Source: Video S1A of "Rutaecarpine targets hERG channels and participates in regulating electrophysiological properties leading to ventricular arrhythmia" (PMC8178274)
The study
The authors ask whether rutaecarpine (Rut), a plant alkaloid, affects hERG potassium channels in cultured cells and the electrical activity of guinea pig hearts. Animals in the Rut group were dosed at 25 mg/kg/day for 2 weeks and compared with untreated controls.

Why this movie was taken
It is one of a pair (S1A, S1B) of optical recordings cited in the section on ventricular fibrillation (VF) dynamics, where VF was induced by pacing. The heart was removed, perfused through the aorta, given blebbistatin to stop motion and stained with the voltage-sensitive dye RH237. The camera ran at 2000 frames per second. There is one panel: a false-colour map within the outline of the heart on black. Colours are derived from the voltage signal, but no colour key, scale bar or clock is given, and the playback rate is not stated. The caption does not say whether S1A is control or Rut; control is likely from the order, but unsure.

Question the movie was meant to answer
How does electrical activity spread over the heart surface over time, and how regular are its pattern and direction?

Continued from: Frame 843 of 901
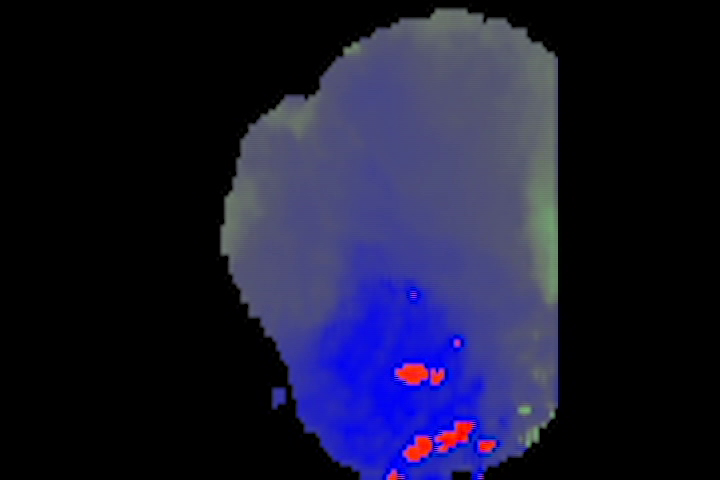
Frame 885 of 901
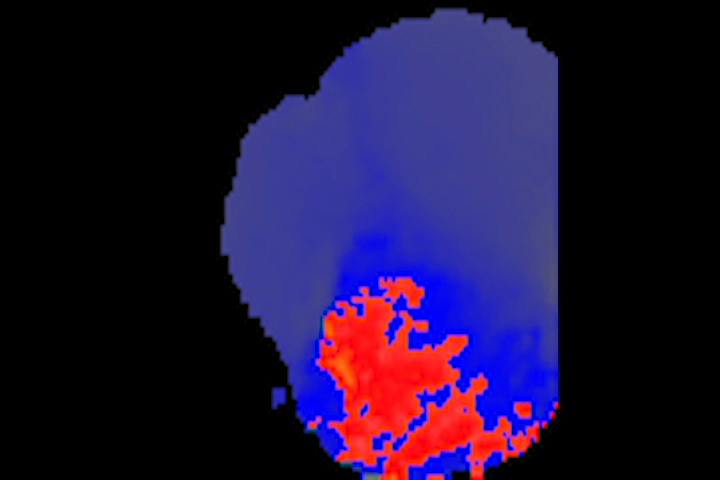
The ventricular core starts a fourth cycle, this time from near-synchrony and at several sites. Most myocytes in the lobe, outer flank, notch and cut-off margin settle into late phase, consistent with staggered repolarisation nearing completion. The core's islands hold at first, then grow while new first-class patches appear beside the flank. These patches enlarge, join and spread faster toward the lobe. Their flank-side edge is first to reach the next class, repeating the earlier order of activation.

My note that the islands never spread was premature: they become part of this beat's onset. Separate starts in closely matched tissue suggest near-simultaneous early depolarisation plus phase wrap, rather than one conducted front, though hidden deeper waves could surface this way. In the cut-off corner, only a small patch and rim specks reverse into the first class; their neighbours advance normally. The core thus reactivates at roughly similar intervals, but its starting pattern varies. No sustained rotor is visible.

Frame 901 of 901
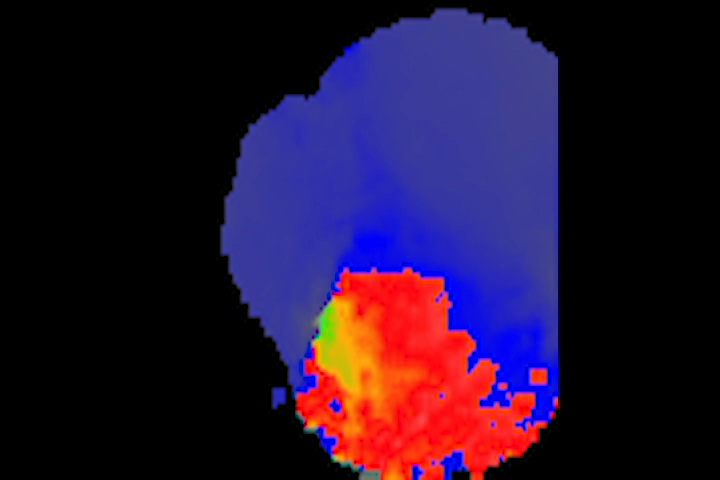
The ventricular core consolidates its fourth activation. Its separate first-class patches merge and most gaps between them fill, quickly at first, after which the edge facing the lobe creeps only slightly. Myocytes on the flank side lead again: a strip there ages through successive classes, and the change broadens inward as a smooth gradient. Far-end flank cells also join piecemeal. Gap filling in closely matched tissue is probably part phase wrap, but the ordered ageing behind it supports real depolarisation spreading between coupled cells.

Along the upper flank-side edge, these advancing myocytes abut late-phase tissue that has not joined, and classes crowd together there. This could be a line of block or a candidate pivot, but no rotation is visible.

The lobe stays late, and the notch has not produced its companion wave before the recording ends. Across the activations, the flank side always leads, but the rest of the direction alternates. The first and third waves swept from the far end toward the lobe, while the second aged along the lobe side before the far end. Starting sites and partner waves vary too. Sustained re-entry is not demonstrated, and the movie alone cannot show any Rut effect.

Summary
Ventricular myocytes pass excitation through gap junctions and recover as potassium currents, including hERG-type IKr, repolarise them. Here the core, at the heart's far end, cycles repeatedly. The map shows position in a cycle, not voltage, and its first few frames carry little information. The core starts in the first signal class, so a cycle was probably under way at the opening; my earlier count of four missed it. New cycles followed at about frames 217–285, 425–465, 619–707 and 843–885, and measured core intervals were about 230, 212 and 206 frames. The file holds only about 300 different pictures, each shown for about three frames. If each picture is one camera frame of 0.5 ms, a cycle lasts about 34–38 ms, or 26–29 Hz, but that step is unstated.

Core myocytes aged flank side first, and the cut-off side last. The core wave fused with the notch wave by frames 353, 559 and 781, and with one from the cut-off margin by 559. Fronts stopped at the lobe. Once per cycle the muscle drew towards synchrony, near frames 160, 400, 605 and 800. Convergence points appeared and vanished; the longest, at the notch (161–327), lasted about three quarters of a cycle. The movie ended during another core activation, with no notch wave.

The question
The movie answers this partly. Activity in the core spreads as broad, recurring waves rather than many wandering wavelets. One part of the direction is regular: the flank side leads and the cut-off side trails every time. The other part alternates. The first and third waves (285, 707) ran from the far end towards the lobe, while the opening cycle and the second wave (559) aged along the lobe side before the far end. Timing is roughly even. The pattern is less regular elsewhere: starts are single or multiple, partner waves vary (465–559, 707–781, 901), and about 40% of the surface, the lobe and outer flank, never completes a cycle. No convergence point outlives one cycle, and other work shows that such points can be spurious beside lines of block (PMC13705599), so no sustained rotor is shown. The companion recording cycles more slowly, about every 278 frames, but neither recording's group is confirmed. With no colour key, stated processing or second surface, conduction velocity, re-entry and any Rut effect cannot be judged.

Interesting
1. Waves repeatedly stop at the lobe (353, 559, 781), which only rocks back and forth within part of the cycle, once per beat. It may be refractory, differently coupled or atrial tissue, receiving electrotonic current or scattered light, or its signal may simply sit to one side of the threshold used to calculate phase. The repeated stop is clear; whether it is true conduction block is not. Raw RH237 traces, local frequency maps and an anatomical photograph would help, as would pacing the lobe directly.

2. The core restarts from varying, sometimes separate sites, yet always ages from the flank side. Deep re-entrant or Purkinje-driven waves may surface there; phase wrap in synchronous tissue could mimic this. My confidence is low to moderate. Simultaneous endocardial and epicardial recording, or Purkinje ablation, could test it.

3. Far-end core myocytes alternate. About a third to nearly half of them retrace their classes before the first and third waves (about 171–207 and 605–647), while very few do before the second and fourth. Together with the alternating direction, this suggests a two-beat alternation, in which recovery is incomplete on every other beat. Alternans has been studied as a route to VF in guinea pig hearts with IKr blocked (PMC9981424). Shallow signals corrupting phase remain possible, and four waves are few. Raw traces over many cycles with microelectrodes could separate these, and a selective IKr blocker could test whether repolarisation timing controls it.

